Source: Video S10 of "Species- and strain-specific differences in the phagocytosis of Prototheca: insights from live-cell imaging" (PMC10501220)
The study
The authors use live-cell imaging to follow encounters between macrophages and Prototheca, colourless algae that can infect cattle and humans. They compare algal species and strains, and different macrophage types.

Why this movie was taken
It belongs to a set comparing two mouse macrophage lines and two P. bovis strains. Here, wild-type immortalized bone marrow-derived mouse macrophages (iBMDMs), activated beforehand with PMA, are mixed with P. bovis strain HP41, an environmental isolate from a cow's feeder in Poland, at three algal cells per macrophage. The grey image shows the cells in transmitted light. Red is Magic Red cathepsin L, a dye that becomes activated by cathepsin L, a protease of late phagosomes. It is a single field, filmed with a ×20 objective at 37°C, one image every 30 s for 1 h. The printed clock reads hours:minutes:seconds. Scale bar 20 µm.

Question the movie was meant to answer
How do the macrophages and algal cells interact over the hour, and where and when does the red cathepsin L signal appear or change?

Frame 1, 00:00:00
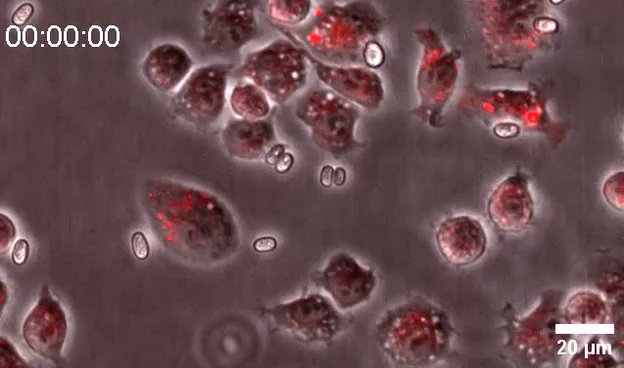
Two cell types share this dish: PMA-activated mouse macrophages and Prototheca bovis, a colourless alga whose oval cells, about 8 µm long with refractile walls, are big meals for phagocytes 15–30 µm across. A macrophage normally binds such a particle through surface receptors, pushes actin-driven membrane around it and seals it in a phagosome. That compartment then acidifies and fuses with lysosomes, gaining proteases such as cathepsin L. Magic Red fluoresces once cathepsin L cleaves it, so an engulfed alga in a maturing phagosome could acquire a signal around it. The experiment asks whether HP41 is captured and whether its compartment gets that far.

At time zero, the macrophages already have active cathepsin L: most carry scattered puncta, probably lysosomes, and a few hold larger, brighter vesicles, so signal alone does not mean an alga has been eaten. Several algae are still free, including a side-by-side pair that may be recently separated sisters. Others touch macrophages, such as the pair against the lower cell of the cluster and the single alga beside the elongated cell with bright vesicles. One overlaps a spread macrophage, where bound and internalized cannot yet be told apart. No alga has a clear cathepsin L rim, so the encounters look early.

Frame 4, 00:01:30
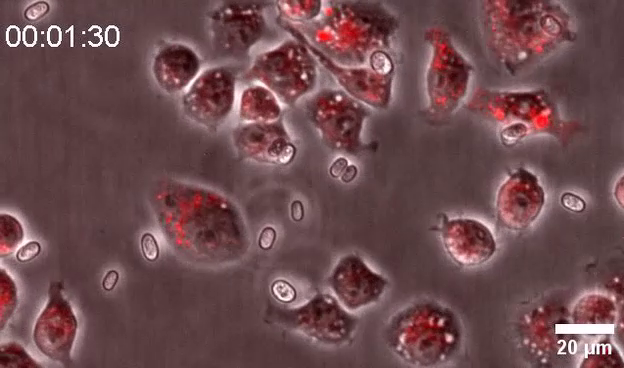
Macrophages are starting to engulf algae within 90 s of filming, so capture is fast where contact already existed. The lower cell of the cluster advances over its attached pair one alga at a time: the nearer alga now lies within the cell outline and has dimmed, while its partner is still bright and mostly outside. An alga loses its bright phase contrast when cytoplasm, closer to it in refractive index than medium, surrounds it. The alga on the spread macrophage has dimmed the same way and sits further in, so it is probably being enclosed. The elongated macrophage has tilted its alga and drawn it against its body, probably by actin-driven membrane pulling on bound receptors.

No clear cathepsin L rim has formed around these algae, as expected if the cups are open or just sealed. Meanwhile, four more algae have settled from the medium, and the free pair has only rotated together, so delivery is largely by sedimentation.

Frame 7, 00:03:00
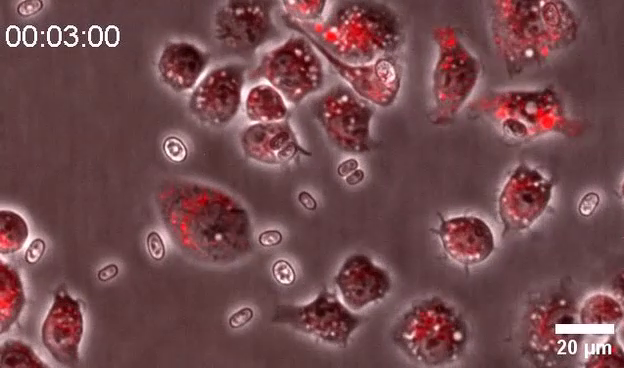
The macrophages are completing uptake of algae they had already bound, in about a minute or two per alga. The lower cell of the cluster has drawn in its second alga: it dims progressively until both lie side by side within the cell outline. This cell now extends a thin, dark projection just beyond them, either a remnant of the cup's leading edge or new actin-driven probing. The elongated macrophage is faster, its alga darkening within about 30 s and then lying within the cell body. The tapered macrophage beside the cluster has widened around its alga, which is still bright, so enclosure is probably incomplete.

None of these three cells' algae has a clear cathepsin L rim, even beside bright vesicles in the elongated cell, so uptake precedes detectable protease delivery there, though sealing itself is not visible. The spread macrophage at the field's corner may be quicker: signal over its alga reaches the level of the surrounding cytoplasm by 00:03:00 as the alga moves inward, but this cell is diffusely positive, so overlying vesicles could give the same look. Two more algae have settled, and free ones mainly rotate and drift; even the one close to the large spread macrophage is not captured, so contact still seems limiting.

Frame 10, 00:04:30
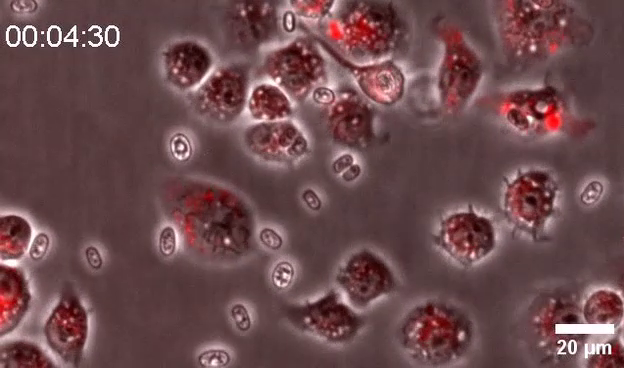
The macrophages are finishing their first meals as new algae arrive. The lower cell of the cluster has retracted its thin projection within about a minute, and both algae now lie dark inside a smooth outline. This favours a remnant of the phagocytic cup, folding back as its actin disassembles. The tapered macrophage has rounded up until its body surrounds its alga, which is dimming but still fairly bright. It needs longer than its neighbours, perhaps because it must gather membrane from a narrow cell.

Cathepsin L still forms no clear rim. Active vesicles lie close to the alga in the elongated macrophage, but closeness does not show fusion.

Another alga has settled between two macrophages, probably after landing on one of them, while an out-of-focus one is still sinking. Two rounded macrophages have extended spikes, probably filopodia, without touching an alga. Algae beside the large spread macrophage remain uncaptured although its edge ruffles, so proximity alone has not triggered engulfment.

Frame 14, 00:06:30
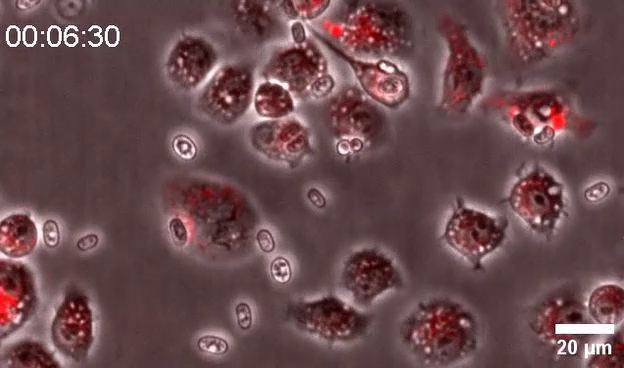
Phagosomes are now probably starting to receive active cathepsin L. In the lower cell of the cluster, signal builds over both swallowed algae, roughly two to three minutes after uptake, and the first alga in the elongated macrophage also looks redder. This fits lysosomes fusing with the new phagosomes, although lysosomes merely pressed against them could look similar at this resolution.

The large spread macrophage has finally captured the alga at its tapered edge, which dims and moves inside the outline within about a minute. Cathepsin L signal gathers along the alga's inward face by 00:05:30, during uptake, so lysosomes may be drawn to the cup before it seals. The alga on the opposite side stays free.

Engulfed cargo does not stop further capture: the elongated macrophage binds a second alga, which soon dims, and another lands on the tapered one. The macrophage above the free pair pulls both against its edge, tipping them end-on; they remain bright, so are still outside.

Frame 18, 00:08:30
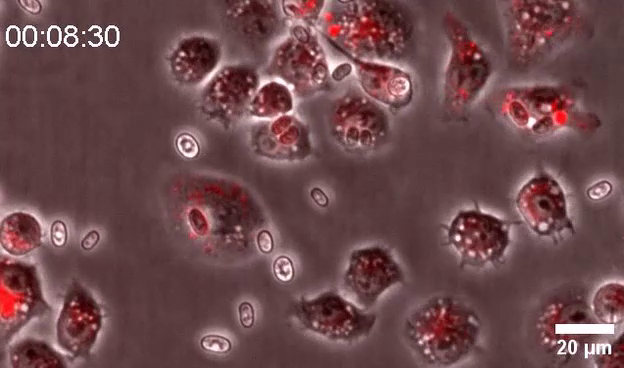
Phagosomes are now clearly acquiring active cathepsin L, so lysosome fusion is the better explanation than mere crowding. In the lower cluster cell, signal sharpens by 00:07:30 into two well-defined bodies matching its algae. The dye probably accumulates around each alga, although signal above and below makes it look filled. The first alga in the elongated macrophage gains a rim, while its second, dark and enclosed by 00:07:30, has none, so each phagosome seems to mature on its own schedule.

The large spread macrophage carries its alga several micrometres inward as the one-sided signal extends around it. This fits transport toward lysosomes, probably by dynein along microtubules.

Uptake continues: the macrophage holding the pair engulfs both together in about two minutes, still without a rim, and the upper cluster cell draws in the alga at its edge. Binding can also fail: the alga on the tapered macrophage apparently slips off to lie beside its tail. That cell's first alga remains bright, so its enclosure is still uncertain.

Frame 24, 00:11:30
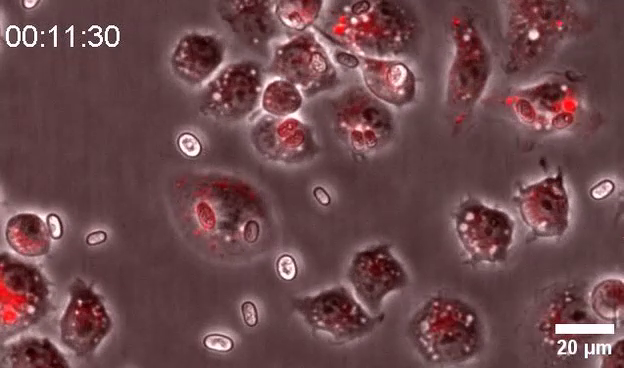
Newly sealed phagosomes are now repeating the sequence seen in the first ones, so maturation follows each phagosome's own age. The macrophage that engulfed the pair has signal over both algae by 00:11:30, within about three minutes of enclosure. The elongated macrophage's second alga also gains a cathepsin L rim, roughly four minutes after it was enclosed. These delays fit lysosomes fusing in turn with each new compartment.

The large spread macrophage captures the alga on its opposite side after minutes of non-committal contact: it dims from about 00:10:00 and lies well inside by 00:11:30, still without a rim. Its first phagosome keeps its signal, so an earlier meal does not stop a second.

The tapered macrophage's alga stays bright, but cathepsin L signal now lies along its inward face, with little on its outer face. Lysosomes have probably gathered there without yet surrounding it, which fits incomplete sealing or a fluid-filled, slow-maturing vacuole. The alga that slipped off this cell lies beside its tail, still free. At the edge of the field, a rounded macrophage has moved against a bright, still external alga. The spindle-shaped macrophage extends a thin lamella that cathepsin-positive vesicles then enter, though no alga is there.

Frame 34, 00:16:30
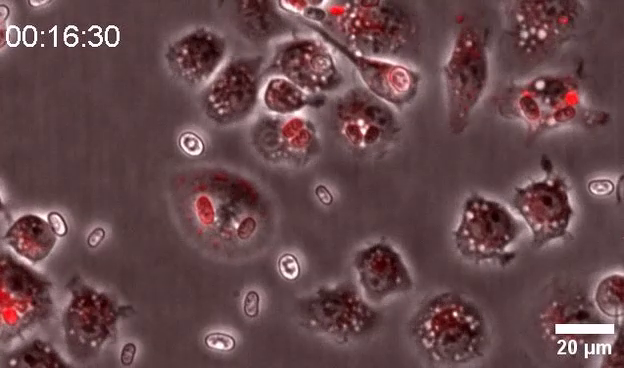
The slow phagosome in the tapered macrophage is finally maturing. The cathepsin L signal on the alga's inward face persists as a crescent, then spreads around the outer side from about 00:14:30 and forms a ring by 00:16:30, while the alga loses some of its brightness. The earlier suspicion of lasting incomplete sealing now looks less likely; late closure or slow maturation, perhaps in a spacious vacuole, fits better. In the large spread macrophage, the first phagosome's signal strengthens and the second alga acquires its own, within about five minutes of lying well inside.

Macrophages are also drinking fluid. The elongated one raises a dark, curled ruffle at 00:14:00, and a large phase-bright vesicle occupies that spot by 00:15:00, probably a macropinosome closed from the ruffle. It has no cathepsin L rim yet. PMA induces macropinocytosis in other macrophages (PMC4310286), which may explain the bright vesicles and restless edges of the two spiky cells.

The alga touching the rounded macrophage remains bright and outside after at least five minutes, so contact still does not guarantee uptake.

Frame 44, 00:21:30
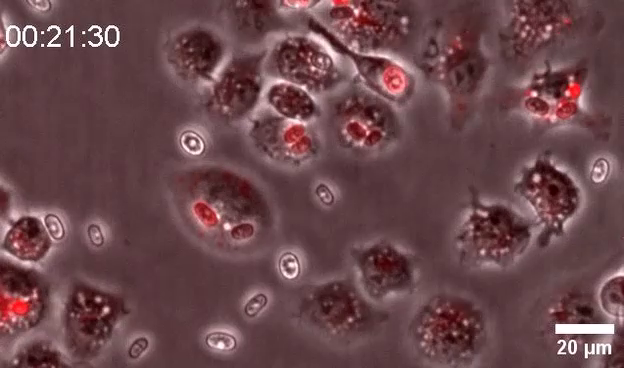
The macrophages are mainly maturing existing phagosomes rather than taking many new meals. Cathepsin L signal strengthens over the second alga in the large spread macrophage and over the engulfed pair, while the tapered macrophage's ring fills in. This fits continued lysosome fusion and accumulation of cleaved dye, though it does not show that the algae are damaged: their outlines remain intact. The upper cluster cell is an exception, as its alga still has no clear rim some 14 minutes after being drawn in, so delayed maturation or incomplete sealing is possible.

Fluid uptake continues too. The spindle-shaped macrophage raises a dark ruffle at 00:17:30, a phase-bright vesicle follows there by 00:18:00, and the cell then spreads. The elongated macrophage's large vesicle gives way to smaller ones by 00:19:00, probably through shrinkage or splitting.

An alga lost by one macrophage is eaten by another. The alga that apparently slipped off the tapered cell has drifted along its tail to the vesicle-rich macrophage at the field's edge, turns end-on against it from about 00:17:30, and darkens inside it around 00:19:30–00:20:00. The failed capture was therefore not simply a property of the alga. The alga by the rounded macrophage remains outside.

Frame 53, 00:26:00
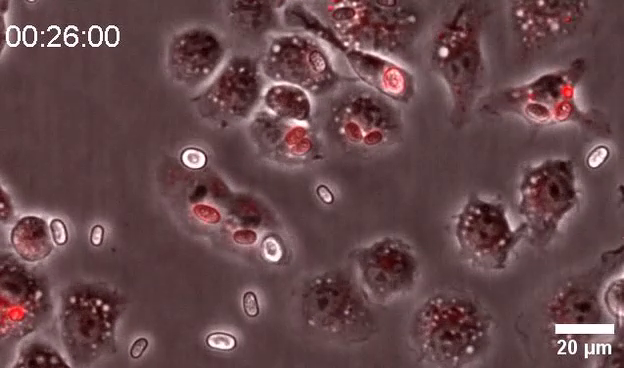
The large spread macrophage, already carrying two meals, is now reaching for two more. From about 00:23:00 it narrows and lengthens between free algae at opposite ends. The lower alga is drawn about 9 µm inward from 00:24:00, and the upper one starts later, jumping about 4 µm in the last 30 s. Their opposite movements, both toward the cell, favour active pulling over drift, probably by thin protrusions not resolved here. By 00:26:00 the lower alga lies within a forming pocket, and the upper one touches the edge. Both are still bright, so neither is clearly sealed in.

Its older phagosomes keep their cathepsin L signal. The upper cluster cell's alga still lacks a complete rim about 19 minutes after it was drawn in, but cathepsin-positive vesicles crowd against its inward face from about 00:24:30, so lysosomes may be starting to reach it. A focus shift at 00:26:00 makes small brightness changes unreliable.

The spindle-shaped macrophage ruffles again, and a large phase-bright vesicle appears near the 00:25:00 ruffle a minute later, probably another macropinosome. The two spiky macrophages keep remodelling their edges without capturing the nearby alga, which mainly rotates.

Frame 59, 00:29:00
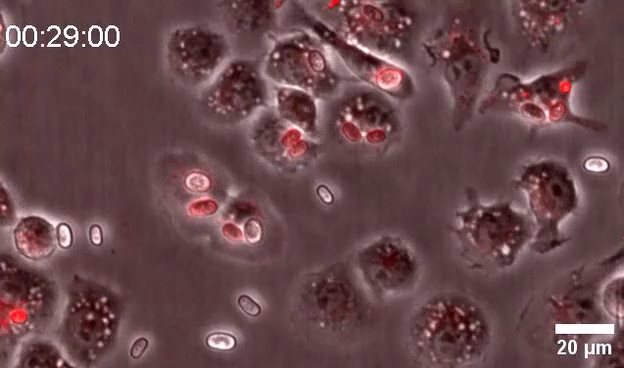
The large spread macrophage is taking in both algae it reached for, bringing its load to four. The lower alga moves inward, dims by 00:27:30 and comes to rest against the older phagosome, while a broad, thin lamella spreads beyond it. The upper alga is drawn in more slowly, and cathepsin L signal gathers around it from about 00:28:00, becoming distinct by 00:29:00 though the alga is still fairly bright. The lower one has no clear rim despite dimming first, so entry order does not set maturation order; nearby lysosomes may have reached the upper compartment sooner, perhaps even before it sealed. A deepening notch gives this macrophage two lobes, so two closely joined cells cannot be excluded.

The spindle-shaped macrophage throws up large, curled ruffles by 00:29:00, away from any alga, consistent with continued macropinocytosis. The upper cluster cell's alga now has weak cathepsin L signal along its inward face, so delivery is beginning some 22 minutes after it was drawn in. The rounded macrophage's neighbour remains outside.

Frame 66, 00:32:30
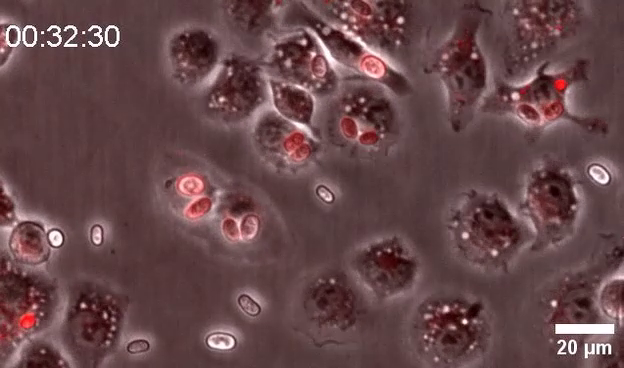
The large spread macrophage is now exposing its fourth meal to active cathepsin L. The lower alga, bare at 00:29:00, tints from about 00:30:00 and carries clear signal by 00:32:30, some five minutes after it dimmed. That delay resembles the earlier phagosomes, so lysosome supply is not visibly exhausted by four meals. The upper alga's rim also strengthens. The upper cluster cell's alga gains a thin but complete rim by about 00:31:00, roughly 23 minutes after it was drawn in. Very slow maturation or late sealing therefore fits better than permanent failure.

The rounded macrophage has turned its alga end-on by 00:31:00, as happened to the pair before engulfment. Here the alga stays bright and outside, so receptor-mediated pulling is possible but uptake has not followed.

The spindle-shaped macrophage's ruffles collapse by 00:30:00, when a phase-bright vesicle appears near them, again fitting macropinocytosis; the cell then elongates. The small macrophage within the cluster narrows into a diamond with bright borders, probably contracting and pulling away from its neighbours, although it has no visible alga.

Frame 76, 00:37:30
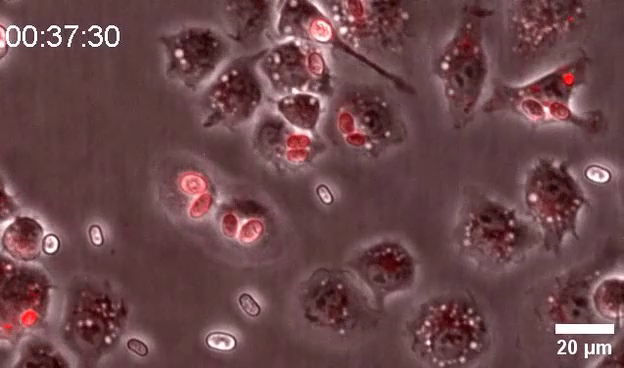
The tapered macrophage is now crawling with its meal aboard. It moves up into its original tail, which had already broadened, carrying the phagosome about 22 µm in five minutes and fastest after 00:33:30. The end that used to hold the alga is left behind as a long, dark strand. This fits a cell whose former tail has become its front while the old body end stays attached, so one large alga does not prevent migration or a switch of polarity. The phagosome keeps its cathepsin L signal, and the alga's outline stays intact.

The upper cluster cell's alga keeps the cathepsin L rim it gained around 00:31:00, and the signal strengthens slightly. The lower cluster cell's two phagosomes swing together without separating, so they are probably held by shared cytoskeletal attachments or crowding.

The small macrophage in the cluster rounds into a teardrop by 00:33:30, then broadens into a wedge between its neighbours, so its contraction was remodelling rather than detachment. No new uptake is evident, and the rounded macrophage's alga remains outside.

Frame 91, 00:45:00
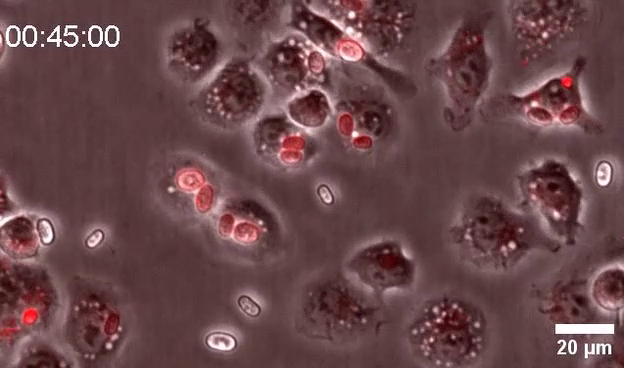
A macrophage near the rounded cell now runs the whole capture-to-maturation sequence in about six minutes. It contacts a nearby alga around 00:39:00 and tips it end-on. By 00:40:00 the alga lies at the cell margin, and by 00:41:00 it has darkened inside. Cathepsin L tint appears by 00:42:30 and is distinct by 00:45:00, so uptake and rapid lysosome delivery remain possible late in the hour. The neighbouring rounded macrophage's alga only swings from end-on to side-on and stays bright, suggesting that this cell holds it loosely without forming a productive cup.

The tapered macrophage reverses: its phagosome travels about 12 µm back toward the strand it had left behind, which thickens as its tip stays put. The earlier crawl therefore looks less like persistent migration than shuttling along an anchored process, probably as contraction and protrusion switch ends.

The small cluster macrophage rounds up by 00:42:30, then flattens again. Older phagosomes keep their signal, with algal outlines intact.

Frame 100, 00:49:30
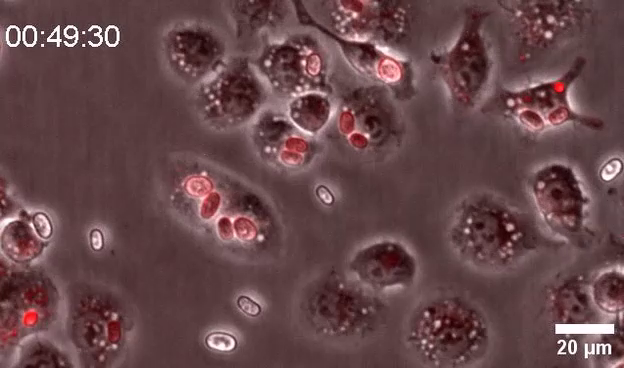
The large spread macrophage is pulling its two lobes back into one body. The notch between them fills in, leaving a single smooth oval, and the gap between its two pairs of phagosomes narrows from about 12 to 9 µm. This favours one cell with four meals over two joined cells, though overlap is still possible. A dark ruffle appears at its free end at 00:46:00 and folds away by about 00:47:00, so a full load has not stopped actin activity at its edge.

The tapered macrophage carries its phagosome another 15 µm or so back, fastest after about 00:47:00, into the place its body held before the crawl. The opposite end, on the side of its original tail, thins to a strand again. This swap of leading and trailing ends supports shuttling, probably through contraction of the narrowing side.

The two spiky macrophages have drawn in much of their edge. No new uptake is evident; the rounded macrophage's alga remains bright and outside. Older phagosomes keep their cathepsin L signal around algae with intact outlines, so protease exposure has not visibly broken them down.

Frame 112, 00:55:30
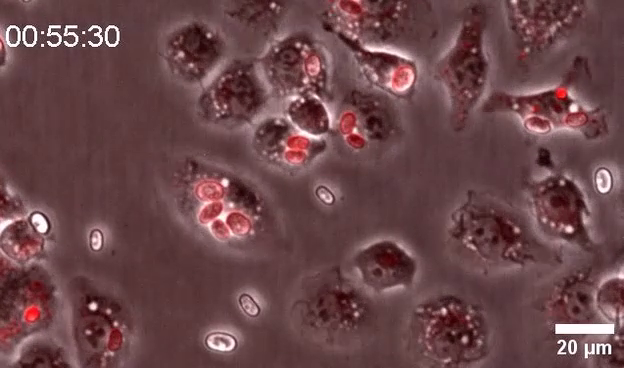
The macrophages are now reshaping themselves around meals they already hold. In the large spread macrophage, the four phagosomes gather into a compact group, the gap between the two pairs shrinking from about 9 to 7 µm. This supports one cell, probably drawing them toward a shared microtubule centre.

The tapered macrophage's trailing strand shortens and thickens while its phagosome advances about 5 µm, mostly before 00:51:00. The strand's anchor has probably released. The phagosome is now only 2–3 µm from where it lay at 00:26:00, before the crawl, so its long excursion was a round trip with almost no net relocation.

One spiky macrophage raises curved arms around empty medium by 00:50:30 and keeps this cup for several minutes. By 00:55:30 only a dark knob remains ahead of it. The neighbouring alga stays free, so cup-like protrusion without bound cargo looks more like macropinocytosis or probing. The elongated macrophage stretches, separating its two phagosomes, and gains a phase-bright vesicle near one by 00:54:30, probably a macropinosome.

The rounded macrophage's alga swings end-on again, still outside. Existing phagosomes retain their cathepsin L signal and intact algal outlines.

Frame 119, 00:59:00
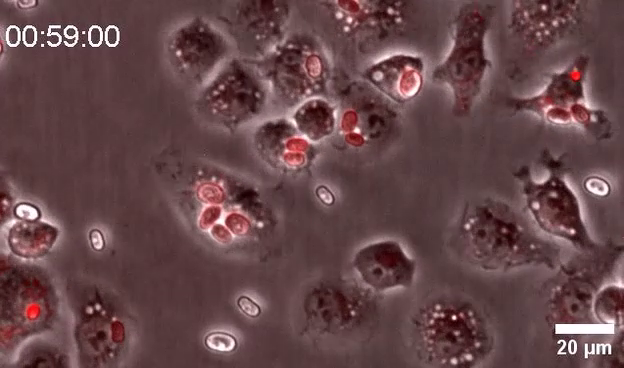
The tapered macrophage is pulling in its rear. Its trailing strand, roughly 20 µm long, is gone by about 00:57:00, leaving a compact body, while its phagosome moves only about 2–3 µm. This supports anchor release, with rear contraction probably powered by myosin. The phagosome still lies about 5 µm from its position before the crawl, so losing the strand has rounded the cell up rather than carried it to a new place.

The elongated macrophage also shortens, mainly from 00:57:00 to 00:58:00, bringing its two phagosomes from about 13 to 8 µm apart. They remain separate, so their spacing reflects cell shape rather than fusion.

The spiky macrophage rebuilds its cup from 00:56:00, with two dark arms flanking a round, phase-bright space that holds no alga. A phase-bright vesicle appears inside the cell by 00:56:30, which favours macropinocytosis, though closure is not visible.

The rounded macrophage broadens as its alga swings side-on, still bright and outside. Several other algae remain uncontacted, so contact and productive binding still limit uptake. Established phagosomes keep cathepsin L signal around algae whose outlines remain intact, showing lysosomal delivery without visible digestion so far.

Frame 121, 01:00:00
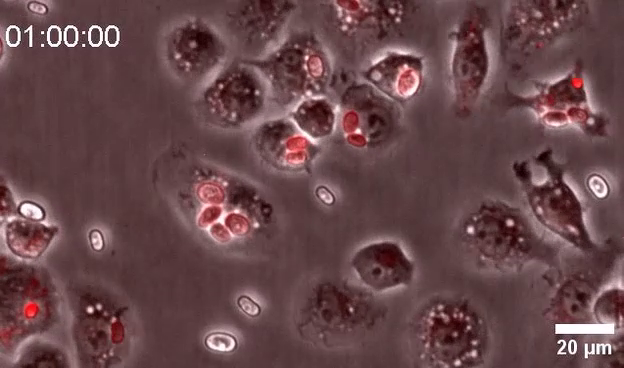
The macrophages end the hour still active at their surfaces, even those carrying full meals. The large spread macrophage, with four algae aboard, raises dark ruffles at both ends by 00:59:30. Within 30 s, one end has smoothed to a thin lamella, while a dark-rimmed, round structure occupies the ruffle site at the other, probably a macropinosome or a curled ruffle that has not yet closed. Its four phagosomes stay grouped, so this edge activity does not disturb them.

The spiky macrophage's cup grows rather than closing: its two arms thicken and flare by 00:59:30, then lengthen around the same alga-free space, probably through local actin assembly. Fluid uptake remains likely but unproven here. The spindle-shaped macrophage withdraws a side projection and narrows.

The rounded macrophage flattens and draws out a corner beneath its alga, which stays bright and outside, so capture is still not achieved. Cathepsin L signal persists around the established meals, with no new uptake and no visible algal breakdown.

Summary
Macrophages capture Prototheca by contact, enclose it in a phagosome and then deliver lysosomal protease. At time zero they already carried cathepsin L-positive vesicles, while free algae were unlabelled. Between 00:01:30 and 00:04:30 several cells drew in bound algae, often within one or two minutes, and the algae dimmed as cytoplasm surrounded them. Signal gathered around the first meals by 00:06:30 and was distinct by 00:08:30. Later meals repeated this sequence on their own schedules. The large spread macrophage took four algae: one around 00:06:30, one by 00:11:30 and two between about 00:23:00 and 00:29:00. All four phagosomes became positive by 00:32:30 and clustered by 01:00:00, probably through microtubule transport. An alga that slipped off one macrophage was eaten by a neighbour around 00:20:00, and another was eaten around 00:40:00. Loaded cells still ruffled and probably drank fluid; one carried its phagosome nearly 30 µm and back again. Some algae were never captured, including one handled for most of the hour by a rounded macrophage. Engulfed algae kept intact outlines.

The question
The movie answers this clearly for uptake and signal timing, and partly for the algae's fate. Macrophages bind, turn and engulf HP41, singly or in pairs, and reach up to four per apparent cell. Cathepsin L signal begins in scattered vesicles (00:00:00), then appears around or over internalized algae, typically three to six minutes after enclosure (00:06:30–00:11:30, 00:45:00). It can take much longer: in the tapered macrophage it stays on the alga's inward face for minutes before closing into a ring by 00:16:30, and the upper cluster cell's alga, drawn in around 00:07:30, has a complete rim only by about 00:31:00. Phagosomes are still labelled at 01:00:00, although several fade, and free algae stay unlabelled. Exact sealing times, algal survival and differences between strains or macrophage lines cannot be judged from this movie alone.

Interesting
1. Phagosome maturation varies widely. The upper cluster cell's alga waited about 23 minutes for a complete rim, far longer than its neighbours' meals. This could reflect late sealing, algal resistance or slow fusion. I am confident of the delay but not its cause. A membrane-impermeant wall dye would mark unsealed algae, and Rab5, Rab7 and LAMP1 reporters would show where maturation stalls.

2. Prolonged contact can fail. The rounded macrophage repeatedly turned its alga without engulfing it, perhaps because it lacked receptors, actin activity or membrane, or because the alga's wall differed. The alga that slipped off the tapered macrophage but was eaten next door shows that at least one failed capture was not a fixed property of the alga. The failures are clear, the cause a guess. Actin imaging, receptor staining and offering the rounded macrophage a fresh particle could separate these.

3. Scattered cathepsin L signal fades strongly in the first 26 minutes, even in macrophages with no visible alga, while the lower cluster cell's two phagosomes hold or gain signal. Consumption of lysosomes by fusion cannot explain loss in alga-free cells, so bleaching, dye loss or lower enzyme activity probably contributes much of it. A companion movie of the same macrophages with strain HP40 fades similarly. Some phagosomes also dim, including both in the elongated macrophage, whose signal falls by about half, so late brightness is not a simple measure of protease content. Confidence is good that the fading is general, low on its cause. Alga-free controls at several exposure rates, with a dextran-loaded lysosome marker, would test this.

